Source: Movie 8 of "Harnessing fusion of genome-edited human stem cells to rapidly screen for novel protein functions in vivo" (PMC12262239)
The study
The authors fuse genome-edited human cells carrying different fluorescent tags to screen for where endocytic proteins are found, then follow up in unfused human induced pluripotent stem cells (hiPSCs) with fast live imaging.

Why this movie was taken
It is the starvation condition. Cells were loaded with Cascade Blue dextran (10 kDa), which accumulates in lysosomes, and kept 8 h in Hanks balanced salt solution, still with dextran, before imaging. Four panels, left to right: Dnm2-GFP (dynamin2, a vesicle-scission GTPase), AP2-RFP (an endocytic adaptor complex), Dextran-CB, and the merge (green, magenta, blue). Tags are at the endogenous genes. The caption also lists ArpC3-HaloTag, but it is not shown. NSPARC confocal z-stacks (0.4 µm steps), about one every 3 s; whether a slice or projection is shown is not stated. The printed clock runs from 00:00 to 01:43. Scale bar 1 µm. No label in the frames states starvation; this comes from the caption.

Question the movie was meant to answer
In starved cells, how do AP2 and dynamin2 signals behave over time relative to the dextran-filled lysosomes?

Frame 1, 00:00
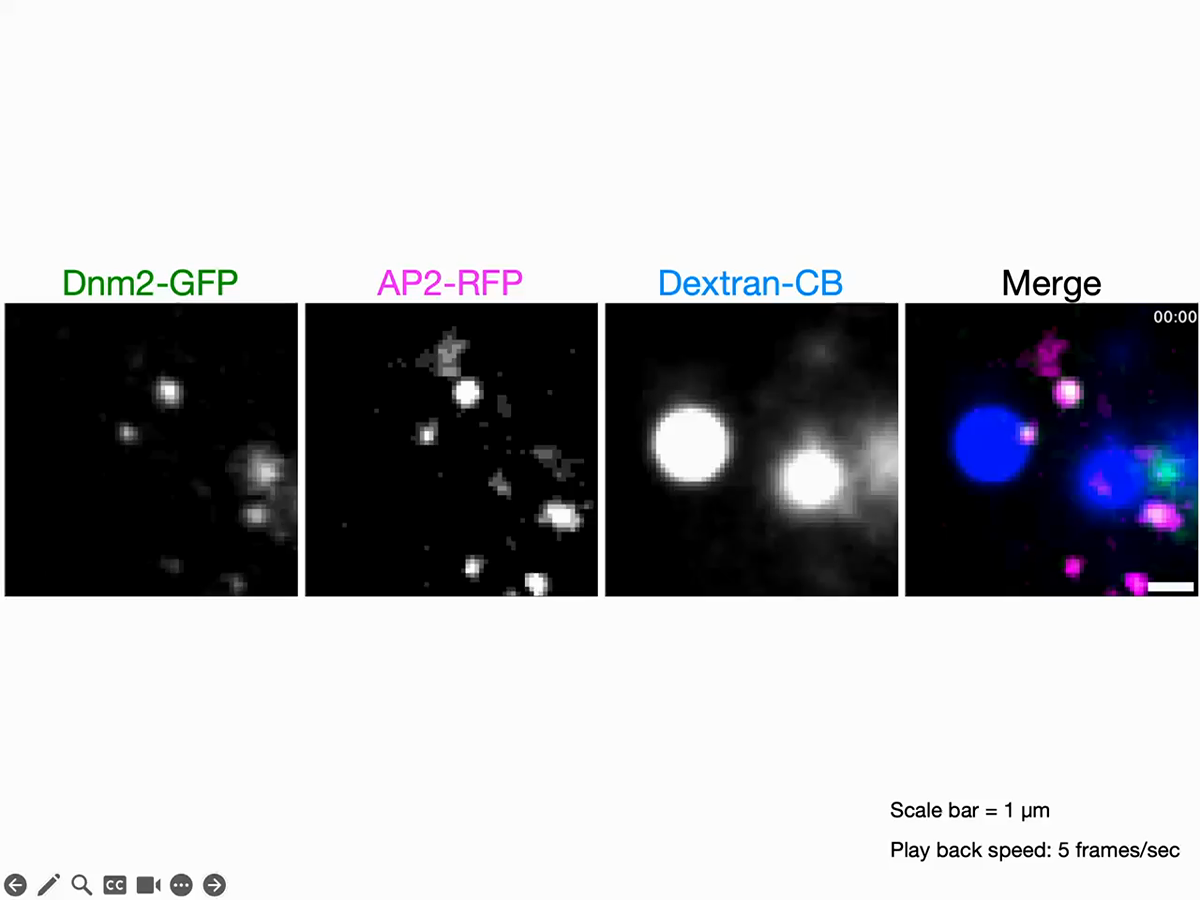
Starved hiPSCs rely on lysosomes to digest their own contents, and here we see a few of these organelles among the cell's membrane-budding machinery. Dextran taken up by endocytosis fills the lysosome lumen, marking two rounded compartments roughly 1.3–1.8 µm across, though saturation may exaggerate their size. AP2 normally binds PI(4,5)P2 and cargo at the plasma membrane and recruits clathrin; dynamin2 then assembles on the bud neck and uses GTP to cut it. In other starved cells, PI(4,5)P2, clathrin and AP2 are needed for autophagic lysosome reformation, which rebuilds small lysosomes from spent autolysosomes (PMC7773396), and dynamin2 is needed to cut the reformation tubules (PMC8632344). The movie probes whether that machinery acts on these lysosomes.

At the start, one small punctum carrying both AP2 and dynamin2 sits at the rim of the larger lysosome, where a coated bud would be expected. A brighter double-positive punctum lies about 1 µm from that rim, so co-assembly is not confined to lysosomes. Other AP2 spots have little dynamin2, perhaps because they are at an earlier stage, and a diffuse dynamin2 patch has little AP2. A single frame cannot separate a lysosomal bud from a plasma-membrane pit or vesicle lying nearby; persistence or shared movement would help.

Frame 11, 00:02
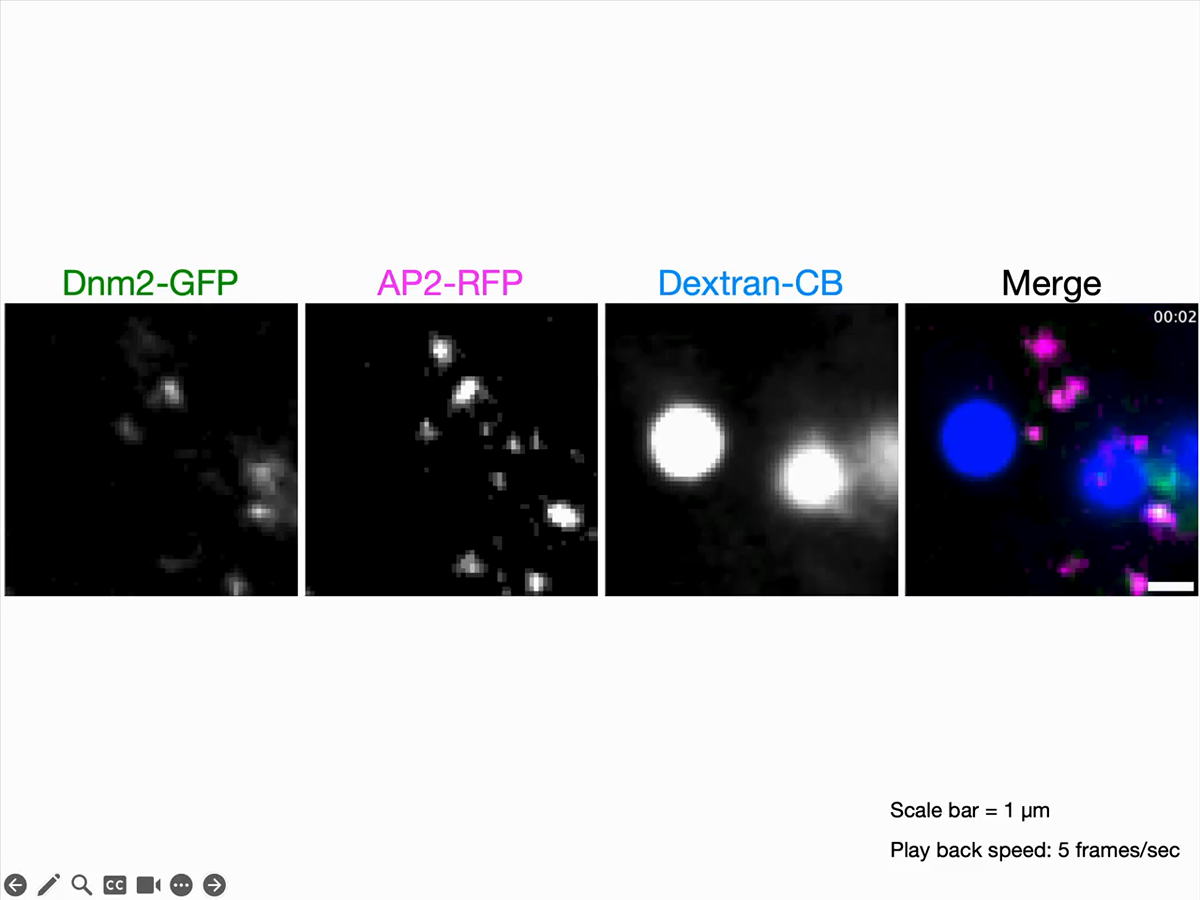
The larger lysosome and its AP2/dynamin2 punctum are parting, so the shared movement expected of an attached bud is not seen. Over about 2 s the lysosome shifts roughly 0.3 µm away while the punctum moves about 0.1 µm the other way, leaving its centre about 0.4 µm beyond the rim. Dynamin2 also falls at this punctum, leaving a smaller AP2 spot. Dynamin leaving after it cuts a neck would fit, but so would a plasma-membrane pit that the lysosome merely brushed past. No dextran is visible in the detached spot, though a small bud could hold too little to detect.

The brighter punctum away from the lysosome also loses dynamin2 and becomes two-lobed, so the loss is not specific to lysosomes. Dynamin2 signal falls by nearly a fifth across the whole field, so focus drift or bleaching could contribute, although a punctum beside the other lysosome keeps both proteins. Meanwhile, a diffuse AP2 patch condenses into a compact spot with little dynamin2, possibly an assembling coat.

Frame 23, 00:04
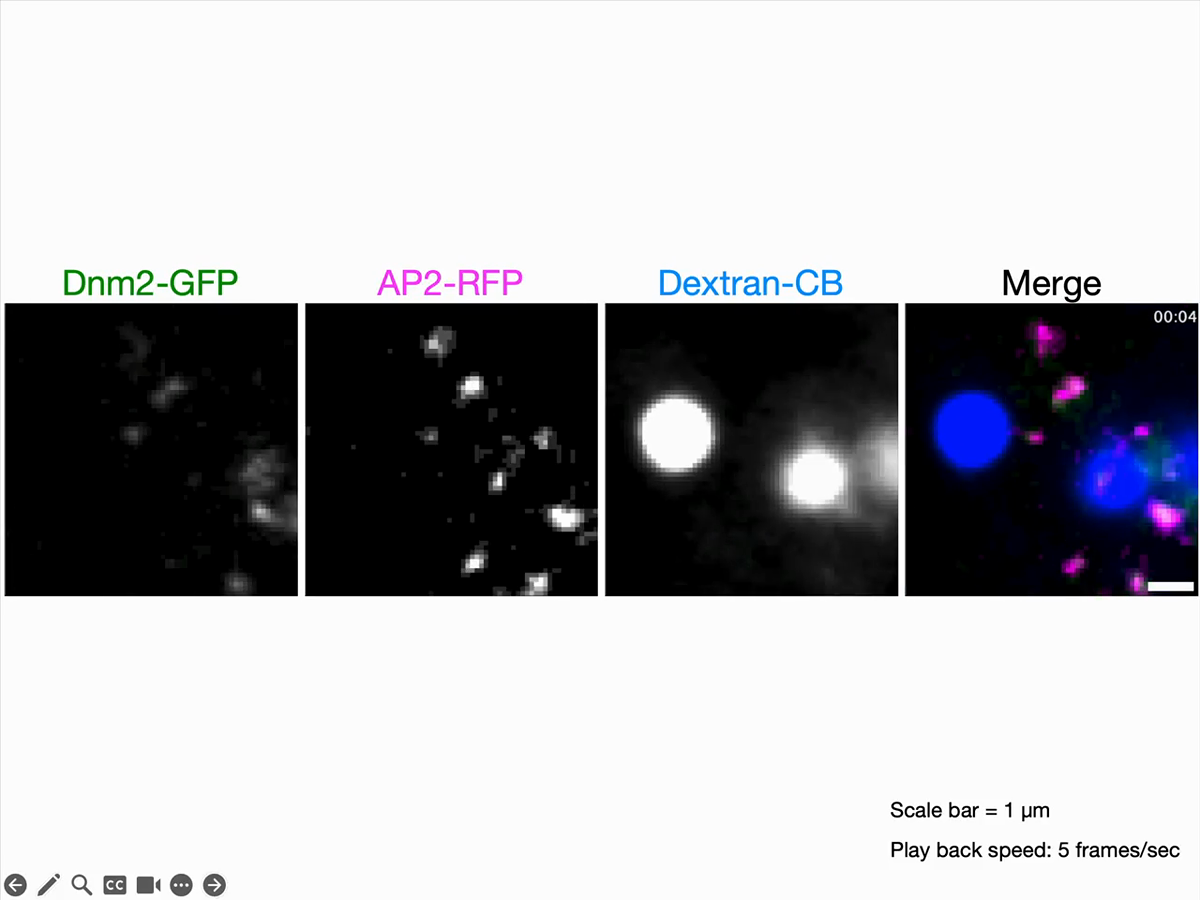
The larger lysosome keeps moving without its former neighbour, which strengthens the case against a stably attached bud. It shifts another 0.2 µm or so while the smaller lysosome hardly moves, so this is the organelle's own motion, probably cytoskeletal transport or jostling, rather than stage drift. The AP2/dynamin2 punctum stays put about half a micrometre from its rim. Its AP2 dims and then partly recovers in the merge, so it is not clearly disassembling. A faint AP2 trace reaches toward the lysosome, but it is too weak to call a tether or tubule.

The brighter punctum away from the lysosomes becomes compact, then elongates again, so its earlier two-lobed shape was not a lasting split. Its dynamin2 remains reduced. Beside the smaller lysosome, one punctum keeps both proteins, while an AP2 spot overlapping the dextran brightens with little dynamin2. That could be a young coat on the lysosome, or a plasma-membrane pit above or below it.

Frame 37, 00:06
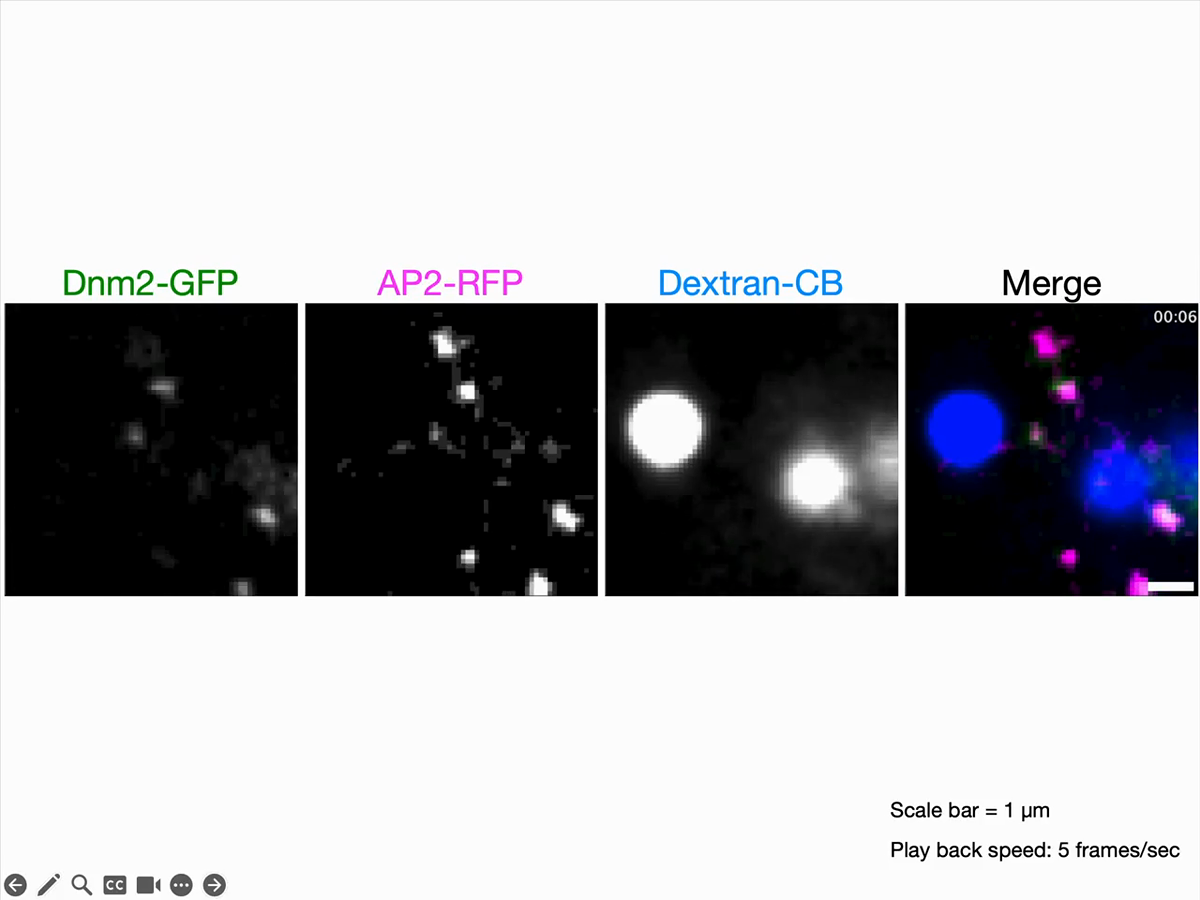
The former neighbour of the larger lysosome still carries dynamin2, so the earlier dynamin2 dip was not a final departure after scission. AP2 nearly fades there and partly returns, while dynamin2 becomes the more prominent signal. The lysosome slides another 0.1–0.2 µm away, leaving about 0.7 µm between its rim and the punctum. A plasma-membrane pit or independent vesicle therefore fits better than an attached lysosomal bud.

The AP2 spot overlapping the smaller lysosome vanishes without a clear dynamin2 peak. Productive clathrin coats in other cells usually last tens of seconds, so this was probably an abortive coat or something leaving focus. The neighbouring double-positive punctum persists.

Away from the lysosomes, the diffuse AP2 patch gathers into a bright spot with little dynamin2, consistent with coat assembly, and the elongated punctum becomes compact. Faint AP2 threads touch the larger lysosome's rim, but similar pixel-wide traces appear elsewhere, so noise is likelier than reformation tubules.

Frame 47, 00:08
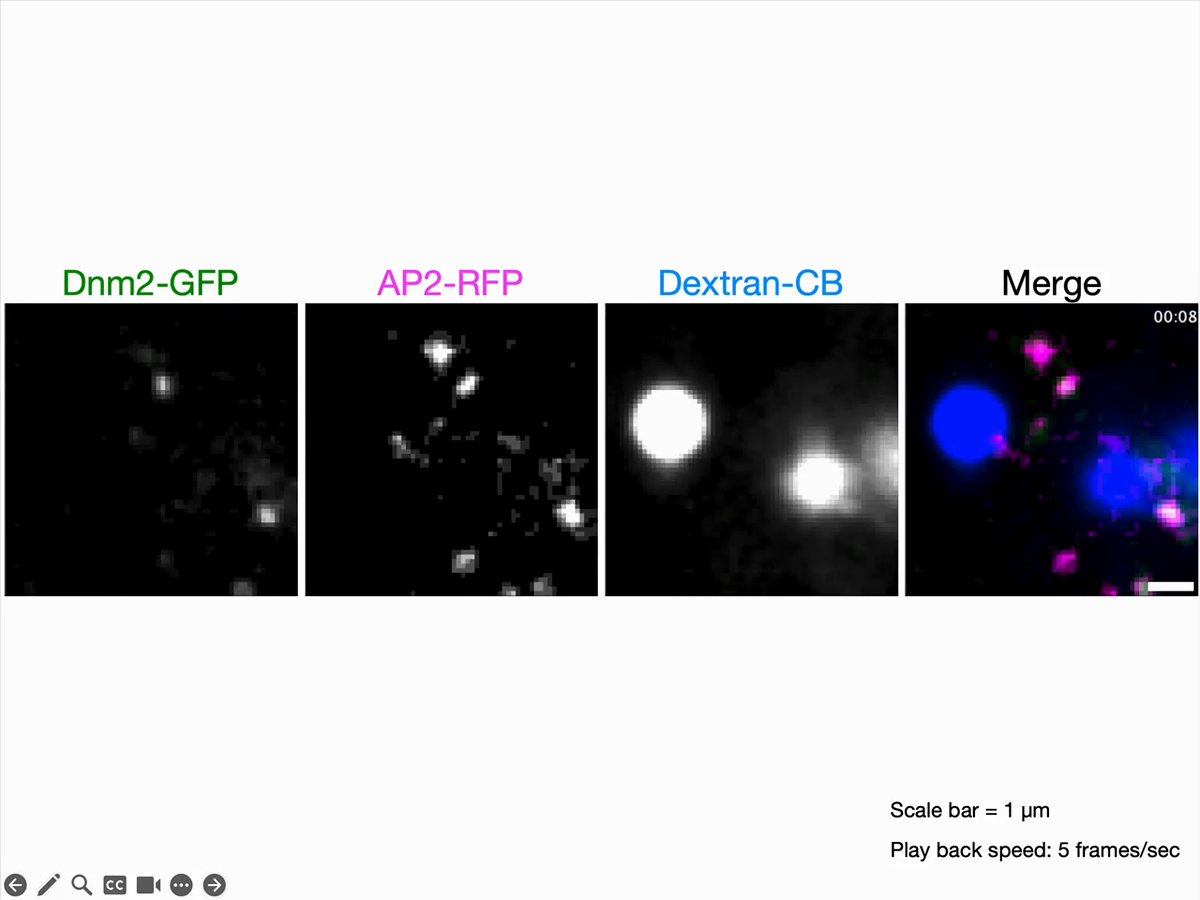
The larger lysosome gains an AP2-positive structure at its rim, the best candidate so far for adaptor recruitment to a lysosome. A small spot sits on the edge of the dextran-filled lumen, with a fainter tail reaching about half a micrometre outward. It is brighter and more continuous than the earlier threads but is absent at 00:07, so it rests on one time point. It carries no clear dynamin2 or dextran. An early coat or a reformation tubule is possible, as is an AP2 carrier or plasma-membrane pit overlapping the rim. Shared movement with the lysosome, which has shifted slightly back toward its former neighbour, would help decide.

That former neighbour loses dynamin2 and is now faint in both proteins, perhaps disassembling or leaving focus. The compact punctum farther off regains dynamin2 while keeping AP2, consistent with a maturing pit. The nearby AP2-rich spot turned diffuse before brightening again, so my earlier reading of steady coat assembly there was too strong.

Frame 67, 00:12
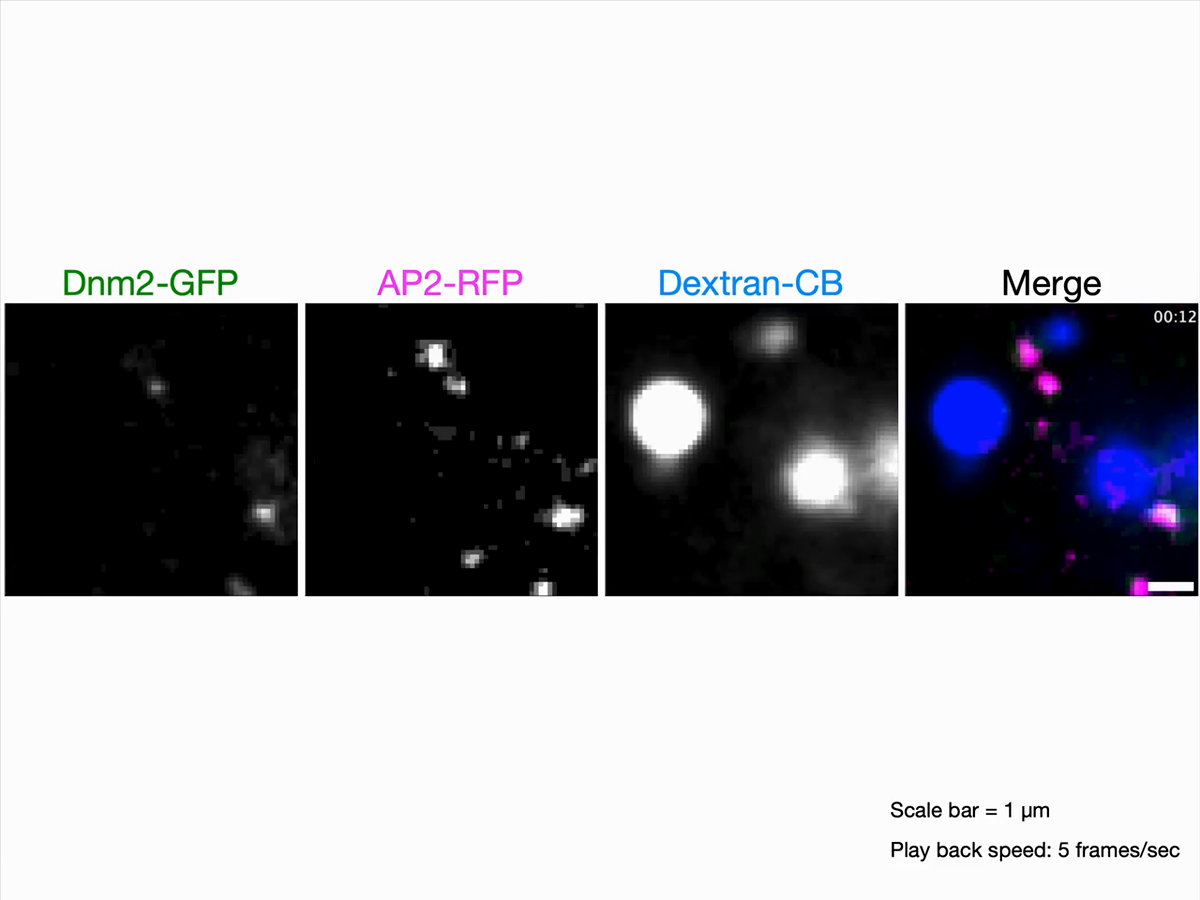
A third dextran-filled compartment, probably a smaller or partly out-of-focus endolysosome, moves in beside the two AP2 puncta away from the original lysosomes. It appears faintly at 00:10, then brightens while travelling roughly 0.9 µm toward the puncta in about 2 s. That speed fits microtubule-motor transport, and the brightening suggests it is also entering the focal plane. It nearly touches the AP2-rich punctum by 00:12, but this punctum was there before it arrived, so proximity here does not show adaptor recruitment to a lysosome.

The AP2 spot and tail on the larger lysosome are gone by 00:09 without a dynamin2 peak, too brief to support a reformation tubule and likelier a passing carrier or noise. The compact punctum loses dynamin2 again while keeping AP2, which weakens my reading of it as a maturing pit. Beside the smaller lysosome, the double-positive punctum persists with no visible change in its position relative to that lysosome, though overlap with a plasma-membrane pit remains possible.

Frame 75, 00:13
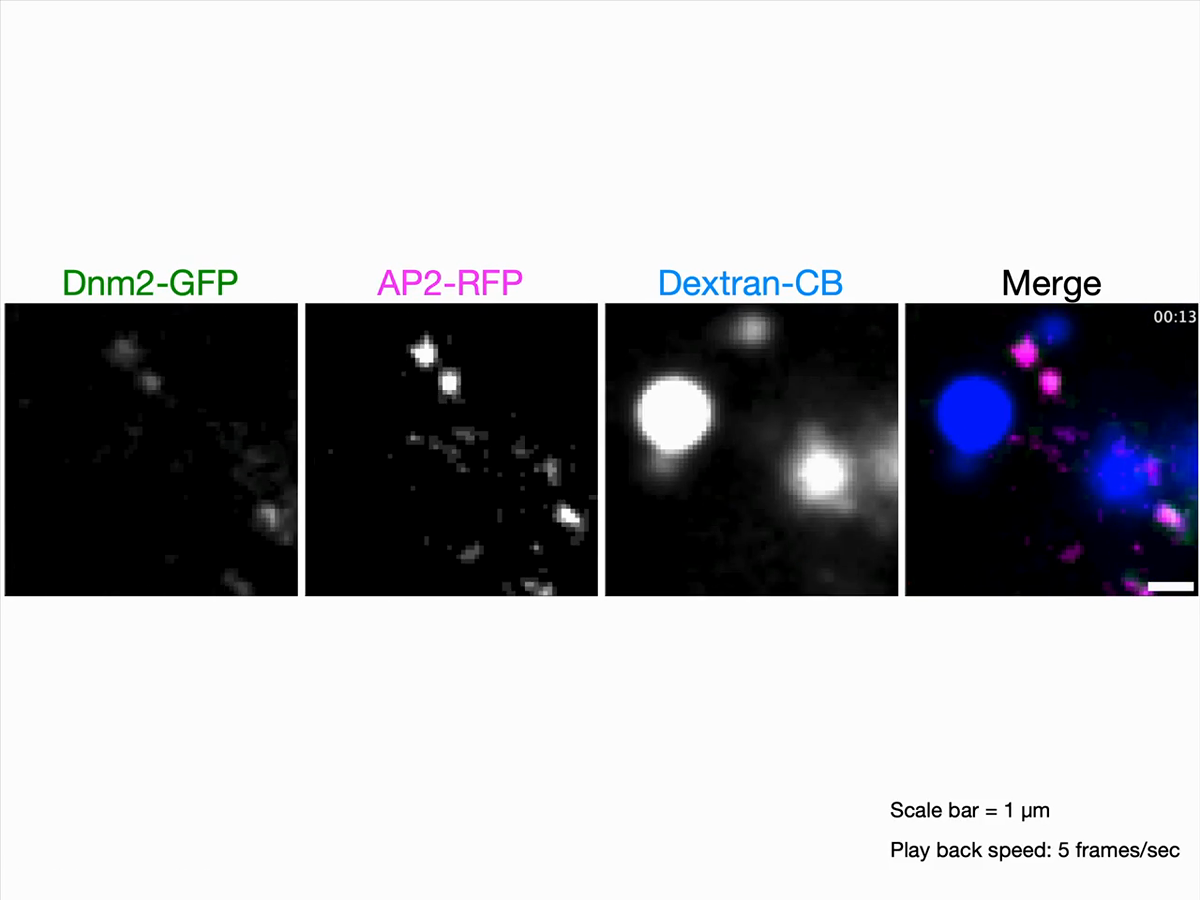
The larger lysosome now shows a clear dextran-containing bulge on the side away from the smaller puncta's cluster, with no AP2 or dynamin2 on it. It built up over several seconds, from a faint smear at about 00:07 to a distinct bulge by 00:11–00:13. A membrane extension is possible, but the lysosome slides about 0.1 µm while the bulge stays roughly in place, so a neighbouring endolysosome partly out of focus fits better. A similar faint extension appears on the smaller lysosome.

The third compartment slows, covering less than half a micrometre and passing beside the AP2-rich punctum rather than visibly fusing or docking. That punctum gains a weak, diffuse dynamin2 signal, as a maturing coat might, although it also lies outside the dextran and began forming before the compartment came near. The compact punctum stays AP2-rich with weak dynamin2.

Beside the smaller lysosome, the double-positive punctum loses part of its dynamin2 while AP2 also dips. Earlier dips recovered, and other signals dim here too, so scission cannot be inferred.

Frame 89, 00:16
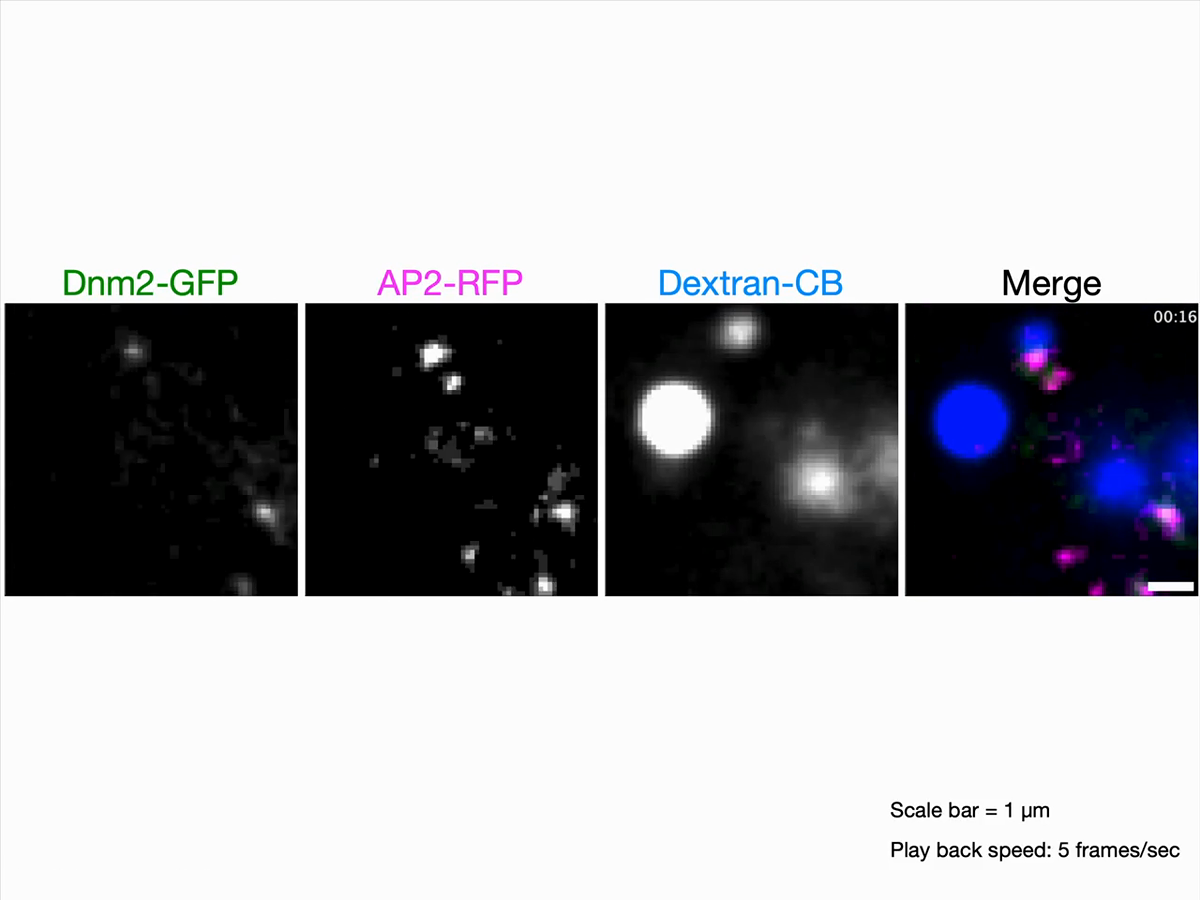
The third dextran compartment and the AP2-rich punctum converge until they abut, the best-supported candidate for AP2 and dynamin2 on an endolysosome so far. Their centres close from about 0.8 to 0.5 µm. The compartment, which was drifting past, turns in toward the punctum, and the punctum shifts about 0.25 µm beneath it; the neighbouring compact punctum moves less and the larger lysosome slides the other way, so stage drift does not explain it. Dynamin2 there tightens from a diffuse haze into a small spot, as a maturing coat might. My reading that the compartment was simply passing was too firm. Still, the coat formed before contact, so a captured carrier or an overlapping plasma-membrane pit fits as well as a lysosomal bud; travelling together would favour attachment.

The larger lysosome's bulge fades without a separating vesicle or dynamin2, probably hidden, retracted or out of focus. The punctum beside the smaller lysosome keeps both proteins, so its dynamin2 dip was not a lasting departure.

